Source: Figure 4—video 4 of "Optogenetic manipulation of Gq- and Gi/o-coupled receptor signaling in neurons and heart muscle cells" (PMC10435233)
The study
The authors express light-activated, G-protein-coupled animal rhodopsins in neurons or heart muscle cells of living zebrafish larvae and test what switching them on with light does to swimming or to the heart.

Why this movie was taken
To compare a Gi/o-coupled rhodopsin with two light-gated channels of known type. Three panels show hearts of transgenic larvae (4 days old in the heart experiments, embedded in agarose), each with one tool in cardiomyocytes: mosquito opsin MosOpn3 (top left), anion channel GtACR1 (top right) and cation channel ChrimsonR (bottom left). In neurons, GtACR1 can hyperpolarize and ChrimsonR can depolarize cells. The same 530–550 nm light activates the tools and excites the red fluorescence, so panels are dark before it; the green label marks illumination. The grey signal outlines heart tissue, probably from mCherry (MosOpn3, GtACR1) or the tdTomato fused to ChrimsonR; it is not an activity reporter. The printed clock runs from about −2 s to 10 s; illumination lasts 10 s. No scale bar.

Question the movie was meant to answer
How do heart size and movement behave during illumination with each tool, and which channel does MosOpn3 resemble, if either?

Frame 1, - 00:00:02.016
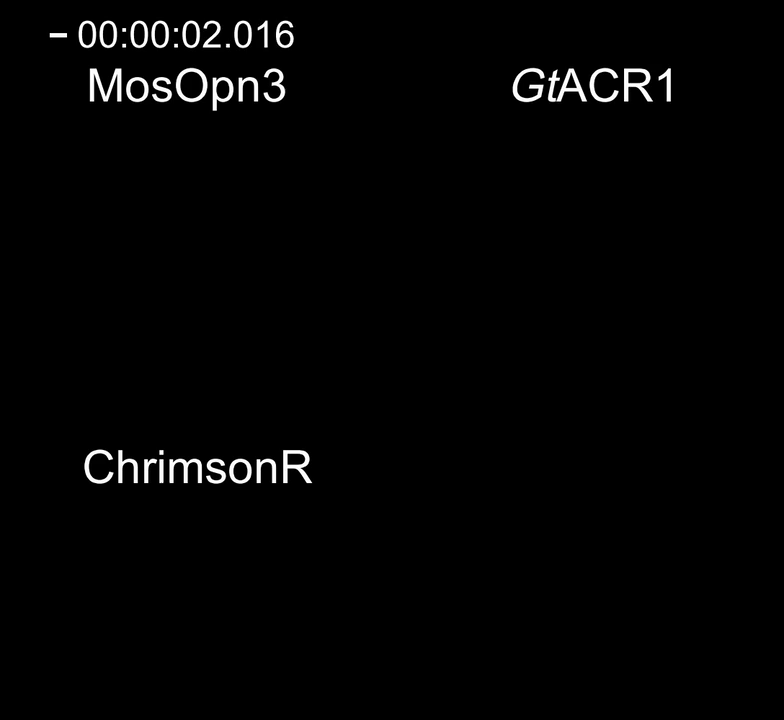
Each larva's heart is a two-chambered pump, an atrium feeding a ventricle, that is already beating at 4 days. Pacemaker cells at the venous inflow normally depolarize spontaneously; the action potential spreads through gap junctions, and calcium entry makes cardiomyocytes contract, so each chamber alternately fills (diastole) and empties (systole).

The experiment intervenes in that cycle through three light-sensitive proteins. ChrimsonR passes cations and should depolarize cardiomyocytes. GtACR1 passes chloride, so its effect depends on the chloride gradient: it hyperpolarizes neurons here, but in heart cells with higher internal chloride it could depolarize them or clamp them near the chloride reversal potential. MosOpn3 is not a channel; it activates Gi/o, whose Gβγ subunits can open GIRK potassium channels, as vagal acetylcholine does through M2 receptors, while Gαi lowers cAMP. An arrest in diastole should leave chambers relaxed and filled; sustained depolarization could hold them contracted.

Two seconds before illumination, all three tools should be largely inactive, and the hearts are probably beating at their own rhythm. The frame cannot confirm this: without excitation light the reporter does not fluoresce, so the black panels do not mean stopped hearts, and the movie provides no pre-light baseline of rate or size.

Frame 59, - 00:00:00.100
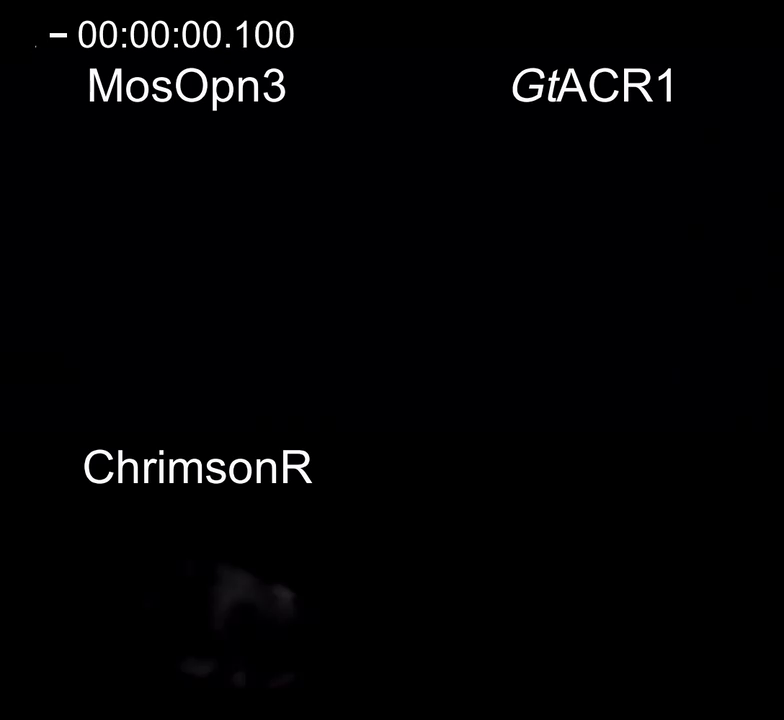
For most of these two seconds the hearts probably kept their own rhythm, because no excitation light was reaching them; at larval rates of roughly 2–3 beats per second that would be several unseen beats. Just before the printed zero, cardiomyocytes of the ChrimsonR larva become faintly visible through what is probably tdTomato, while the MosOpn3 and GtACR1 hearts stay dark.

If that glow is real excitation, photons are already reaching ChrimsonR as well: its retinal isomerizes and its cation pore opens within milliseconds, so depolarizing current may be starting in this heart slightly ahead of the clock. The signal's appearance reports light arriving, not depolarization or contraction, and a small offset in panel alignment or video frame blending could also explain it. The dim, partial outline does not show whether the chambers are filling or emptying, so there is still no pre-light heart size to compare with.

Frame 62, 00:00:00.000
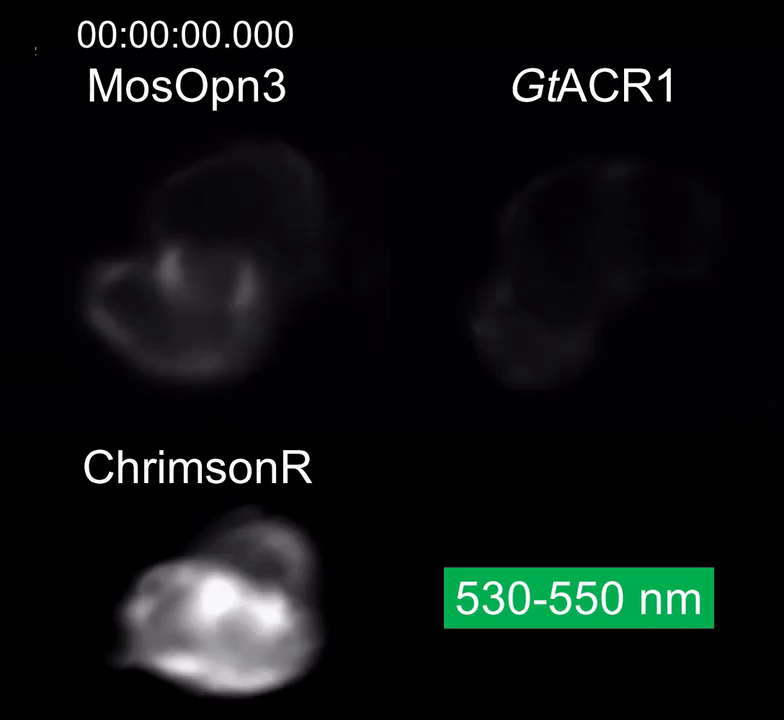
Light now reaches all three hearts, so each tool starts acting on a heart caught mid-cycle. Both channels should pass current within milliseconds. MosOpn3 must first activate Gi/o and release Gβγ to open GIRK channels, which typically takes tens to hundreds of milliseconds, so its heart here is probably still close to its natural state.

Cardiomyocytes become visible as two joined chambers. In the MosOpn3 heart, two bright patches where the chambers meet are probably the atrioventricular junction, its wall seen edge-on; the chamber with the brighter wall may be the thicker ventricle. The ChrimsonR heart looks compact, but with no pre-light view this could be systole, anatomy or viewing angle; its soft outline suggests that it moved during the exposure. Its brighter signal reflects reporter level or exposure, not stronger activation. The GtACR1 heart is dim, probably because its light came on partway through the exposure.

The same effect probably explains the earlier faint ChrimsonR glow, which showed the brightest parts of this heart in one held image: light arrived just before that exposure ended, giving the channel a head start much shorter than a beat.

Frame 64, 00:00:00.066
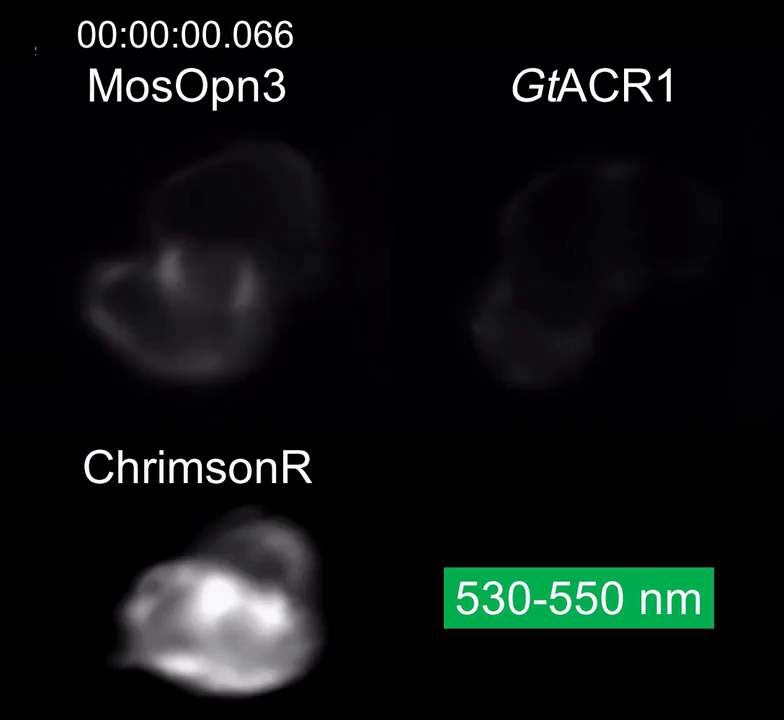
No heart can be judged over these 66 ms, because the camera delivered no new image: each panel still shows the heart it caught at light onset. Cameras taking about eight or nine images per second sample a beat of 2–3 per second only three or four times, so stillness this short says nothing about a pause, a stroke or an arrest.

The molecules are faster than this view. Both channels have had time to open, and ChrimsonR and GtACR1 could already be moving the cardiomyocyte membrane away from its normal cycle, whereas the MosOpn3 pathway has probably only begun to release Gβγ and open GIRK channels. Whether any of this stops a beat, and whether chambers are held relaxed or contracted, needs new images spanning at least a full beat period.

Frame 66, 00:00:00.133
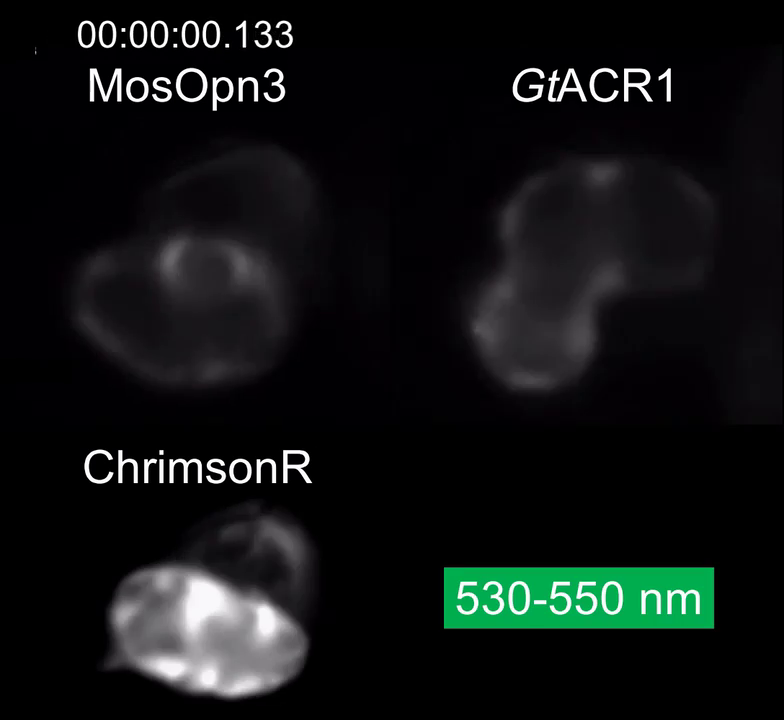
In the MosOpn3 heart, blood is probably passing from atrium to ventricle, so the pump is still cycling. The chamber with the brighter wall, the presumed ventricle, widens by about a fifth as its wall thins and dims, while the other chamber shrinks slightly. The two patches of the presumed atrioventricular junction curve into a ring, as expected if the canal deforms during filling. Gi/o signaling has therefore not yet stopped this heart, though GIRK opening may have begun.

The GtACR1 heart is beating too. The bright patches between its two thin-walled lobes shift toward the thick-walled end, so the lobe on that side narrows by roughly an eighth while the far lobe widens by about a tenth. Such an exchange of width is what two chambers on either side of a valve would show, so the patches may mark the atrioventricular junction, drawn along by a contracting ventricle. Its brightening reflects fuller illumination of the exposure, not chloride current.

The ChrimsonR heart's brighter chamber becomes flatter and sharper-edged, and its wall patches more distinct. This could be contraction driven by cation current, or its own beat, with less motion blur.

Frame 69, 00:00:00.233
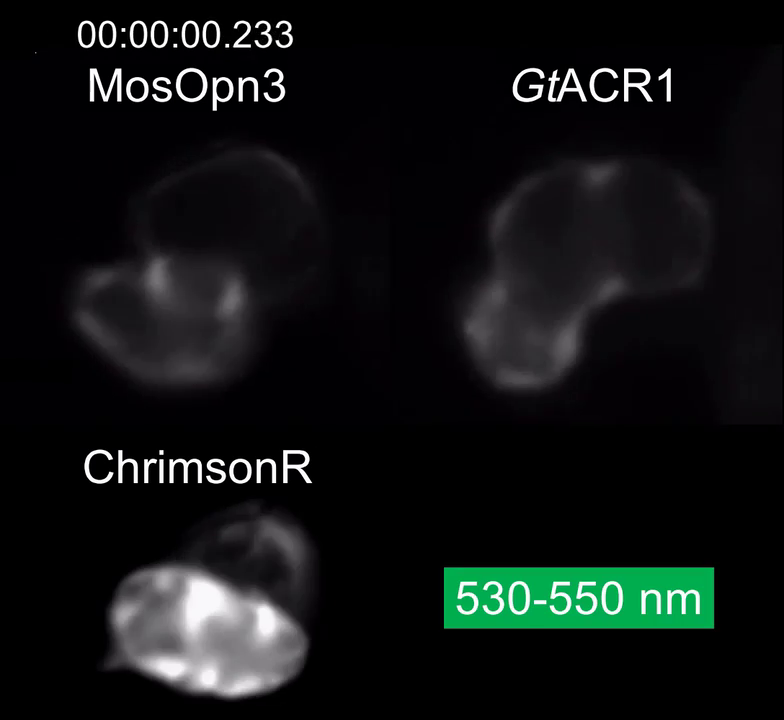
The MosOpn3 heart moves from ventricular filling into ejection, so Gi/o signaling has still not stopped conduction or contraction. Its presumed ventricle narrows by nearly a fifth and its wall brightens as muscle gathers, while the presumed atrium rounds out and refills. The two patches of the atrioventricular junction are displaced toward the ventricle, as expected when ventricular shortening pulls the valve plane with it.

The GtACR1 heart is also still moving. The thin-walled lobe that had narrowed widens again, while the thick-walled part below it narrows by about 7%. If lobe and thick-walled part are one ventricle, its body is relaxing after a beat that probably began before the light, while its outflow end shortens last; if they are separate chambers, one fills as the other contracts. Either way, chloride conductance has not yet stopped all movement.

The ChrimsonR heart cannot be judged here, because its panel still shows the previous camera image; its compact shape is no evidence of a held contraction.

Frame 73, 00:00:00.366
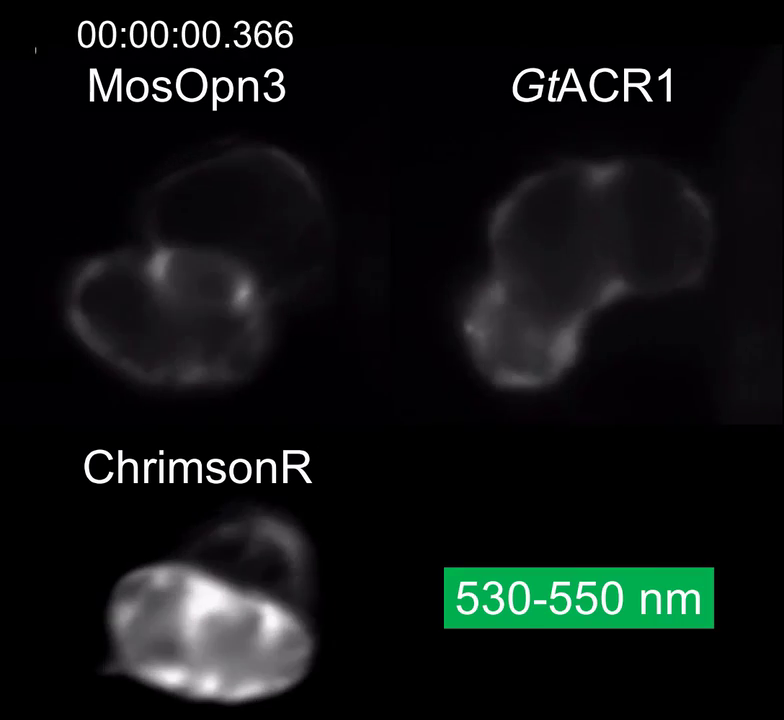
The MosOpn3 heart relaxes again after the last ejection, so Gi/o signaling has still not visibly stopped it. Its presumed ventricle widens and its wall thins, while the patches of the atrioventricular junction spread apart and move back toward the atrium, as expected when shortened muscle lets go of the valve plane. The atrium does not shrink noticeably, so this may be early diastole before atrial contraction. It could also be the start of a relaxed arrest if GIRK current is now building; the next beat, or its absence, will tell.

The GtACR1 heart keeps its narrowed thick-walled part and wide neighbouring lobe, with only sharper wall detail. Chloride current may already be preventing the next beat, but similar phases sampled twice would look the same.

The ChrimsonR heart's brighter chamber enlarges in both length and width, its outline growing by about a tenth, roughly half the relative gain of the MosOpn3 ventricle. It had been flattened one image earlier, so this is probably relaxation and partial refilling after a weak beat. Cation current has therefore not locked this heart in full contraction.

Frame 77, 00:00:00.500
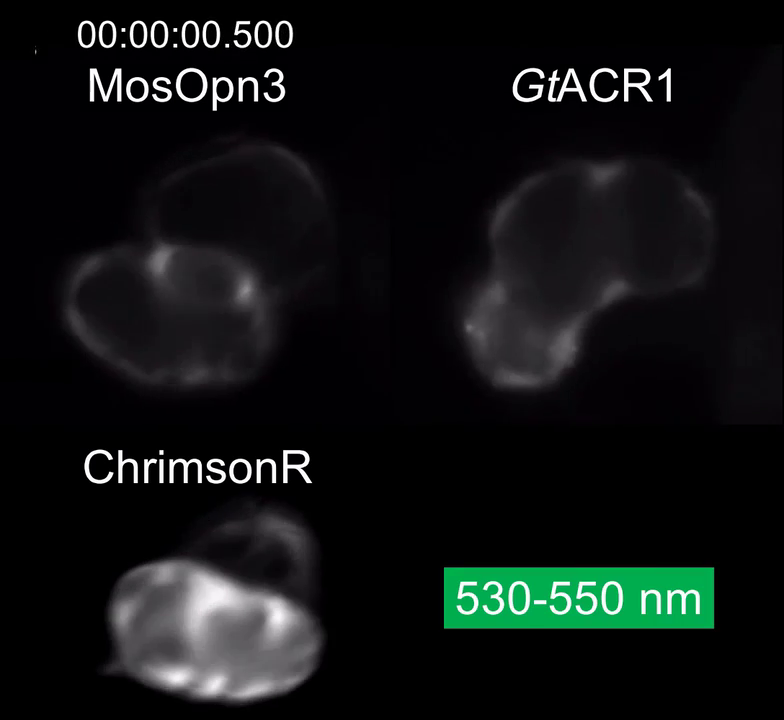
The MosOpn3 heart stays relaxed and filled: its ventricle gains only a sliver of width, the atrium stays round, and the atrioventricular patches barely move. The next atrial contraction should be due about now at 2–3 beats per second, so this quiet fits Gβγ-opened GIRK channels beginning to hold pacemaker or atrial cells below threshold. A normal or lengthened diastole is not yet excluded.

The GtACR1 heart hardly moves, so its thick-walled part has remained narrow for about 270 ms without an intermediate position. That makes my "similar phases sampled twice" explanation less likely and favours arrest under chloride conductance. Whether that part is truly contracted is uncertain without a pre-light view.

The ChrimsonR heart's brighter chamber enlarges a little more, reaching an outline nearly a fifth larger than at its flattest. Contraction followed by this relaxation resembles one last beat. Sustained depolarization would allow relaxation: inactivated sodium and calcium channels block new action potentials while calcium is pumped away, so arrest need not mean lasting full contraction.

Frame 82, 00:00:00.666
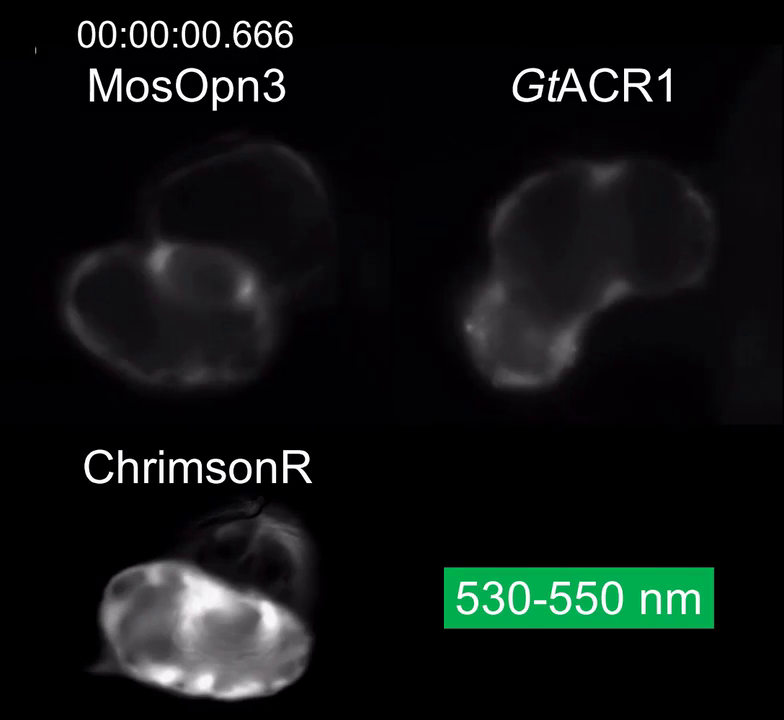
The MosOpn3 heart now looks paused in diastole. Its ventricle stays wide, its atrium round and its atrioventricular patches nearly fixed, past the time when another atrial contraction was due at 2–3 beats per second. It completed a filling and an ejection after light onset before stopping, a delay that suits Gi/o activation followed by Gβγ-opened GIRK channels holding pacemaker or atrial cells below threshold. Unusually slow natural beating still cannot be excluded.

The GtACR1 heart has held its posture for about 430 ms, roughly a full beat period, so arrest is more likely there too. Its thick-walled part is still narrow, consistent with chloride conductance clamping cardiomyocytes depolarized, though that remains a guess.

In the ChrimsonR heart both chambers shift the same way together, with little change in size, and their walls turn sharp. Sharp walls fit a heart that has stopped moving within each exposure, although a focus change could contribute. The refilling has ended and no new stroke begins, so the last beat is probably over and cation current may now be blocking the next.

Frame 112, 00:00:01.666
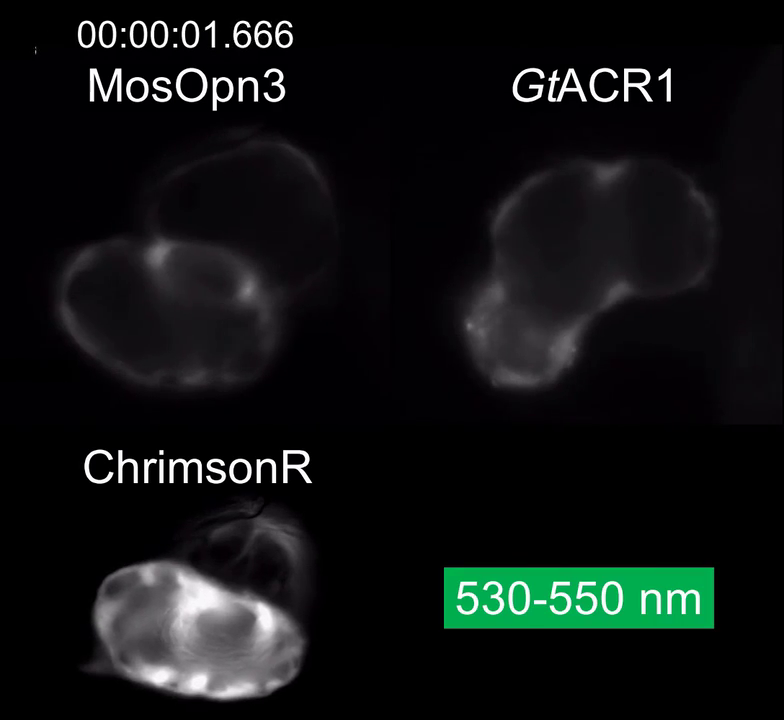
All three hearts are now effectively arrested: none makes a coordinated stroke for a full second, when about two or three beats would be expected at 2–3 per second. Arrest alone therefore cannot show which channel MosOpn3 resembles; the posture of the stopped chambers is more informative.

The MosOpn3 heart stops in diastole. Its ventricle not only stays wide but slowly expands a little more, with the atrioventricular patches nearly still, as expected if venous pressure keeps filling relaxed muscle. This makes a slow natural rhythm less likely and fits GIRK channels holding pacemaker or atrial cells below threshold, though potassium current is not measured here.

The GtACR1 heart keeps its narrow lower chamber beside a rounded neighbour, a different posture that remains compatible with a depolarizing chloride clamp. The ChrimsonR heart creeps slightly sideways with almost unchanged size. That gradual drift favours passive settling over the residual twitch I considered, and its cardiomyocytes probably remain depolarized and unable to fire.

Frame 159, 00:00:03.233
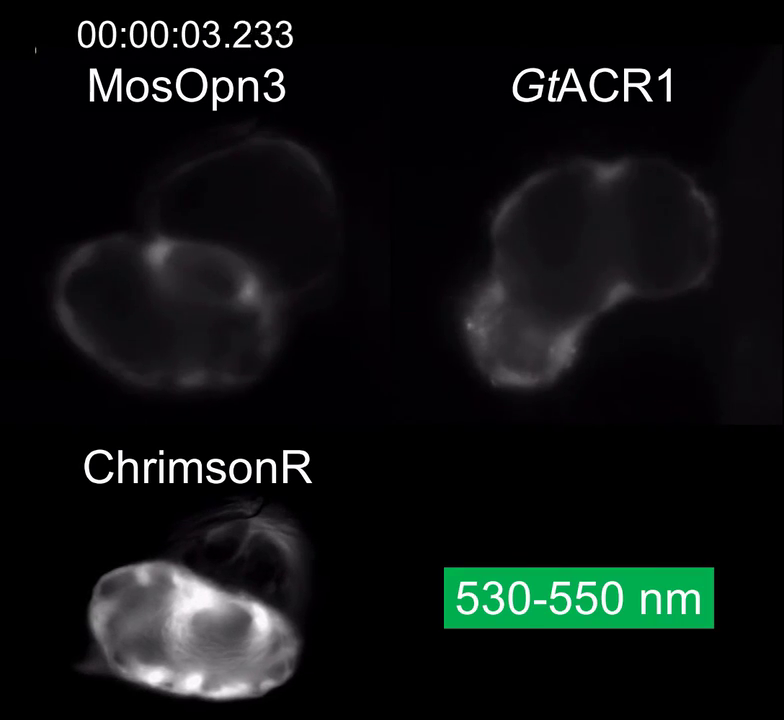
All three hearts remain arrested through another 1.6 s, long enough for roughly three to five beats at 2–3 per second, and no escape beat appears. A brief jolt blurs the MosOpn3 heart near 2.7 s, but it carries both chambers and the atrioventricular patches together and neither fills nor empties, so it is body movement rather than a beat.

The MosOpn3 heart is stopped but not static. Its ventricle keeps widening slowly at its free wall, its atrium also expands slightly, and the atrioventricular patches hardly move. Passive filling of relaxed muscle explains this better than a pump stroke, in which one chamber would shrink as the other grew. With ejection stopped, arterial pressure probably runs down while blood continues draining into the veins and heart. Persistent arrest fits continuing Gi/o activation and open GIRK channels, without visible recovery through desensitization.

The GtACR1 heart holds its posture with almost no such filling. Stiff, depolarized muscle could explain that, since GtACR1 depolarizes adult zebrafish ventricle (PMC6304430); yet in larval hearts it lowered calcium and relaxed the muscle (PMC10435232), so this heart may simply have been full already. Both chambers of the ChrimsonR heart drift sideways together without changing size, which points to displacement of the whole heart rather than muscle action.

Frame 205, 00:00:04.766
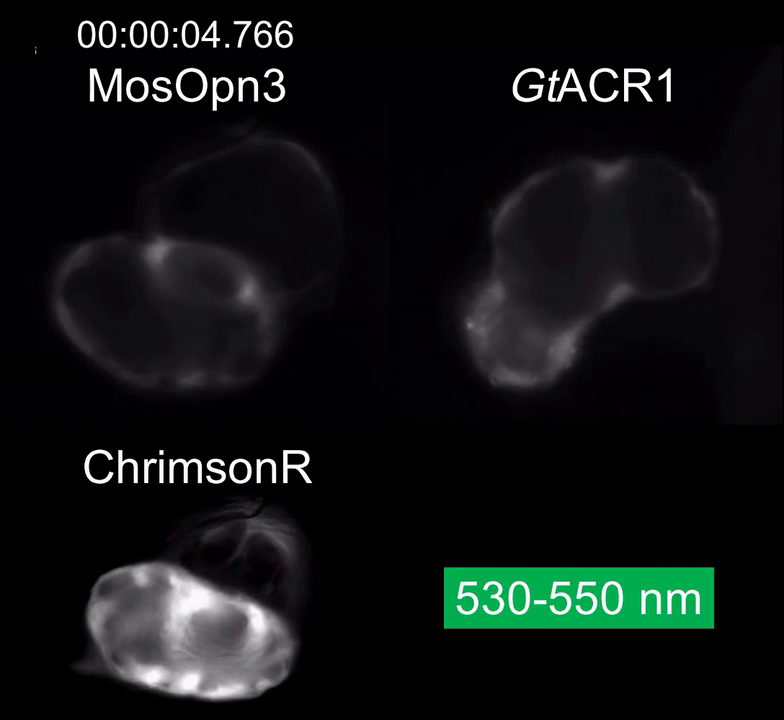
All three hearts stay arrested for another 1.5 s, with no escape beat in any of them, so each tool still prevents coordinated excitation nearly halfway through the illumination.

The MosOpn3 ventricle has almost stopped expanding. Its free wall gains at most a sliver while the atrium and atrioventricular patches hold still, so filling pressure is probably now balanced by passive wall tension. Sustained Gi/o signaling with open GIRK channels would keep the muscle relaxed at this volume, and there is still no sign of desensitization.

The GtACR1 heart keeps its narrow thick-walled part beside the rounded lobes, which fits a steady chloride clamp but does not reveal the membrane voltage. In the ChrimsonR heart, the brighter chamber and its dim, folded neighbour creep sideways together by nearly the same amount, so the whole heart, or the whole larva, is still shifting. The brighter chamber also shortens by about 1%, too little to separate from tilt. The MosOpn3 heart still differs from the ChrimsonR heart in its broadly filled, diastolic posture.

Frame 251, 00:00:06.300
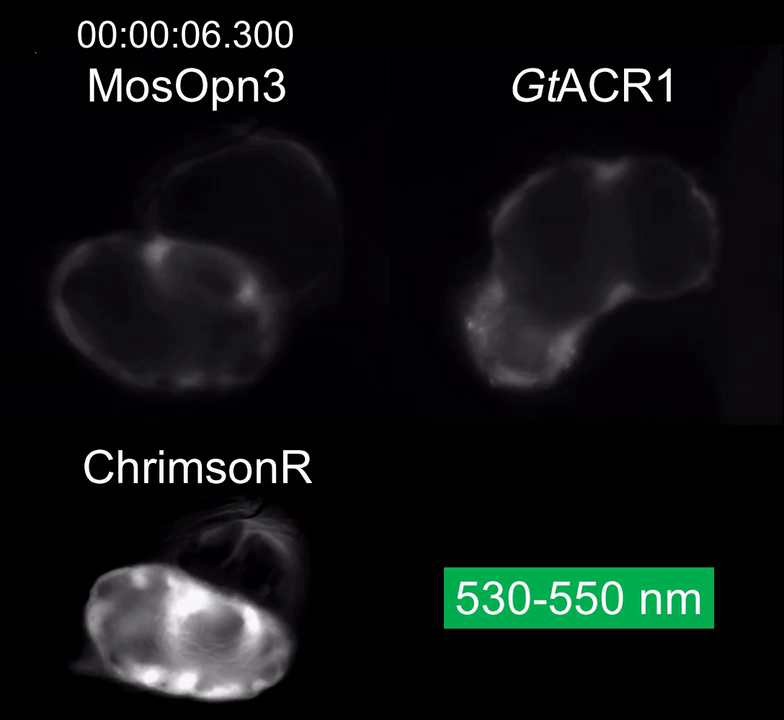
All three hearts remain arrested for another 1.5 s, now past six seconds of light, with no stroke passing between chambers. Each tool is therefore still blocking coordinated excitation.

The MosOpn3 heart keeps its diastolic shape: its ventricle stays wide, its free wall edging outward at most slightly, and its atrium remains round. Passive filling seems nearly complete, and continued Gi/o activation, probably with GIRK channels still open, shows no visible desensitization.

The GtACR1 heart is unchanged, its narrow thick-walled part still beside a broad, thin-walled neighbour that does not empty. That unequal posture argues against stiff, depolarized muscle as a description of the whole heart: chloride current may hold one part contracted, or simply block firing with the heart unequally filled.

The ChrimsonR heart's brighter chamber now shortens by a percent or two: its end next to the dim chamber moves inward farther than its opposite tip, and the dim chamber follows. Slow shortening without a beat fits a gradual rise in tone, as when sustained depolarization leaks calcium into muscle that can no longer fire, though tilting of the heart could look similar.

